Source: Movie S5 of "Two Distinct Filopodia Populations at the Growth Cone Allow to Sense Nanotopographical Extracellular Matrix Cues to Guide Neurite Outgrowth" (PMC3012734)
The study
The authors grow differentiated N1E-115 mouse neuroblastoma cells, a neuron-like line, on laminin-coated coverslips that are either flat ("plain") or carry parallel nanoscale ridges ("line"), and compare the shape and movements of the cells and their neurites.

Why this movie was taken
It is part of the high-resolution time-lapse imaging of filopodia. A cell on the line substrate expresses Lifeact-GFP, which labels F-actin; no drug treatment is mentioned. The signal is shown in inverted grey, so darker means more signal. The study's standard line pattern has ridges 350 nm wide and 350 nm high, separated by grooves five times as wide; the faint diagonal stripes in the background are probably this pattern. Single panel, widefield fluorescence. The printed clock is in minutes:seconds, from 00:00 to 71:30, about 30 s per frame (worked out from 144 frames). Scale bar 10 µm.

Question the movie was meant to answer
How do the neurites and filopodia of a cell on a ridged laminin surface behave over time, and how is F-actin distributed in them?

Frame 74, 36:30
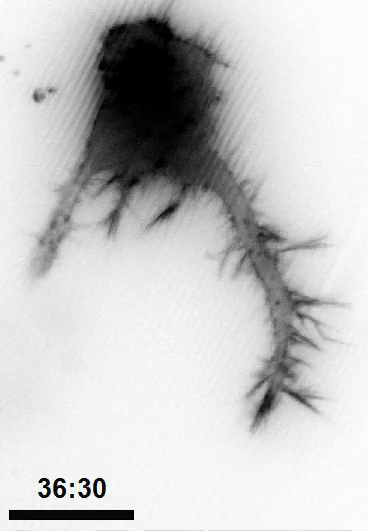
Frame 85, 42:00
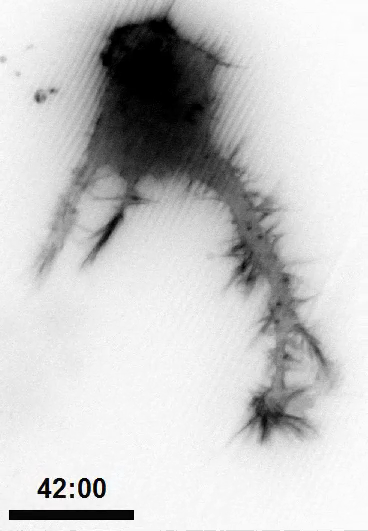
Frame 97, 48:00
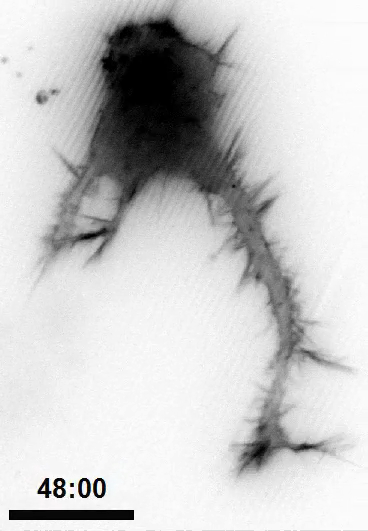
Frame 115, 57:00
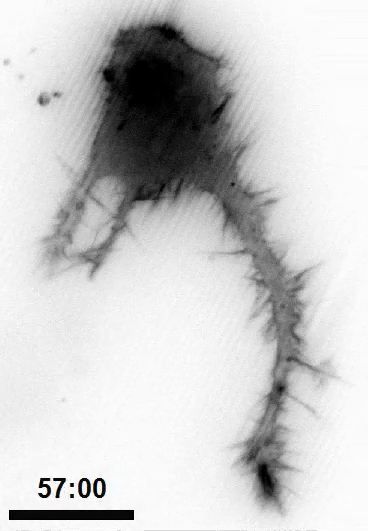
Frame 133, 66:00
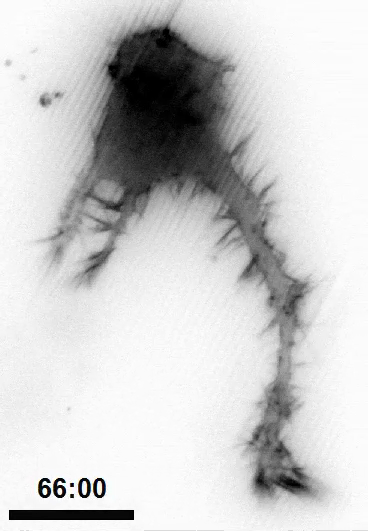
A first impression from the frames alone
One shaft site seems to regenerate outward, ridge-crossing spikes after the growth cone has moved on. Frames: outward spikes or actin-dense patches appear at almost the same place beside the shaft around 32:30, 34:30, 40:30, 46:30-49:00 and 57:00-59:00. A new lateral patch sits there again at 71:30. The cone meanwhile advances several µm, and several generations collapse without making a branch. The notes treat these as separate wave endpoints or spikes; the recurrence suggests a place with memory. Established: in other neurons, axonal actin patches raise filopodia, and collateral branches mature only if microtubules enter. Inference: this could be a primed but failed branch site, a lasting adhesion, or a local feature of the substrate.

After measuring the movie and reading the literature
Side spikes recur, but not at one spot
In one cell, spikes keep appearing on the outer side of a growing nerve-cell process, but their base shifts 3-5 µm tipward and one base stays occupied for about 18 minutes, so this is not one fixed spot regrowing spikes; actin-rich pulses travel down the same side and accompany 3 of the 5 spike episodes, which could be chance.

The first reader saw outward spikes returning to one place on the outer side of a ridge-crossing neurite and suggested a site with memory. Spikes do keep appearing on that stretch, but the single-site claim does not hold up. All that follows is one neurite in one cell.

After correcting stage drift with two independent particles, five lateral episodes are visible, starting or thickening at frames 64, 79, 94, 110 and 142, on shaft the growth cone has left. Their base is not fixed: it lies near y=312 px at 32-36 min, 340-344 at 47-52 min, about 350 at 55-59 min and 368 at 71 min, a tipward shift of about 3 and then 4-5 µm, while the cone moves more than 8 µm. It neither stays put nor travels with the cone. Nor are all episodes new: a protrusion tracks without a break from frame 87 to 123, thinning to a faint fibre at 104-109 before thickening. The place is not special: windows nearer the soma are occupied more often. Birth clustering on the convex side is slightly above chance (25 of 36 against 20, p=0.025), in the first reader's favour, but broken tracks inflate it and the injected control shows the test is weak.

The kymographs also show motion. Four actin-dense fronts run tipward along the convex edge at about 1.4-2.6 µm/min. A guide-free shear test favours tipward motion there (z about 6, against about 1 for the reverse); the concave side shows only slow movement both ways. Three of four fronts accompany a spike onset or regrowth, but the fourth arrives as the spike ends, and the frame 94 and 142 episodes have no resolved front. Three of five could be chance. My preferred reading, serial wave endpoints with an old filopodium sometimes surviving, is therefore an inference at about even odds. A lasting adhesion could explain frames 94-118. A substrate defect is unlikely because the base moves. A primed branch site cannot be excluded: microtubules, branch markers and shaft stretch were not measured.

The paper reports unstable shaft filopodia and cites this movie for them; in the passages and figures examined it does not discuss recurrence or pulses. Travelling actin waves with lateral filopodia, stalling actin blobs before branches, patches giving rise to filopodia and reduced actin recurrence on nanoridges are in print. Movies S3 and S4 show aligned neurites and no comparable site, a weak control. At most this is another case of known behaviour.

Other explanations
1. A persisting filopodium, adhesion or retraction fibre (0.2 as main account; probably true for frames 94-118). For: faint fibre at frames 104-109, unbroken track 87-123. Against as a full account: the base is elsewhere at frames 64-75 and 143. No adhesion marker.
2. Ordinary unrelated shaft filopodia, coincidence (0.15). For: other shaft windows are as occupied or more; paper describes such filopodia; front-spike coincidence is within chance. Against: weak convex clustering, directional fronts.
3. Primed or failed branch site with memory, fixed on the shaft (0.1). For: convex clustering p=0.0075-0.026, stable base at frames 96-118. Against: part of that is one continuous protrusion; base creeps 3-5 µm; site is not unique. Untested: microtubules and branch markers not imaged, and shaft stretch was not measured, so a site carried with moving shaft material is not excluded.
4. Local substrate feature (0.05). For: a scratch-like oblique feature lies to the right. Against: base moves in substrate coordinates; no point feature seen at the base positions beforehand, though cell halo and filopodia limit this view.
5. Stage drift or repeated frames: rejected.

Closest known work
Nearest: PMC5741660 (opened): hippocampal actin waves with filopodia and lamellipodia on one or both shaft sides, 2-3 µm/min, 2-3 per hour, mainly anterograde. Same form; here somewhat slower, more frequent and shorter-range.
PMC12457675 (opened): cortical neurons on flat and 3.2-µm-spaced ridges; measures recurrence of actin-track starts as 'spatial memory' and finds it lower on nanoridges. Same question; differs in cell type, 10 µm radius, 1-min windows, and keeps only tracks above 5.4 µm/min.
PMC6168249 (opened): Drosophila dendritic actin blobs, ~1 µm/min, stall where branches then form. Same travel-then-stall idea; here only transient spikes.
PMC8899016 (opened): axonal actin patches precede filopodia; branch maturation needs a microtubule. No travel or recurrence in the passages read.
PMC4805541 (abstract only). PMC2845293 and PMC3181514 could not be opened.
Left as new: only that one ridge-crossing N1E-115 neurite shows tipward, convex-side actin fronts and a tipward-shifting spike zone.

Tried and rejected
First shaft segmentation followed spikes instead of the shaft, replaced by a path-traced axis. Phase correlation of scratch and stripes gave unusable shifts, so particles were used. Shear test is degenerate at v=0 and gave no value at extreme speeds. Clustering test weak, as its positive control shows. Searches for recurrent filopodial sites returned general branching papers. Claim that pulses drive the spikes narrowed after recounting: 3 of 5 episodes, 3 of 4 fronts.

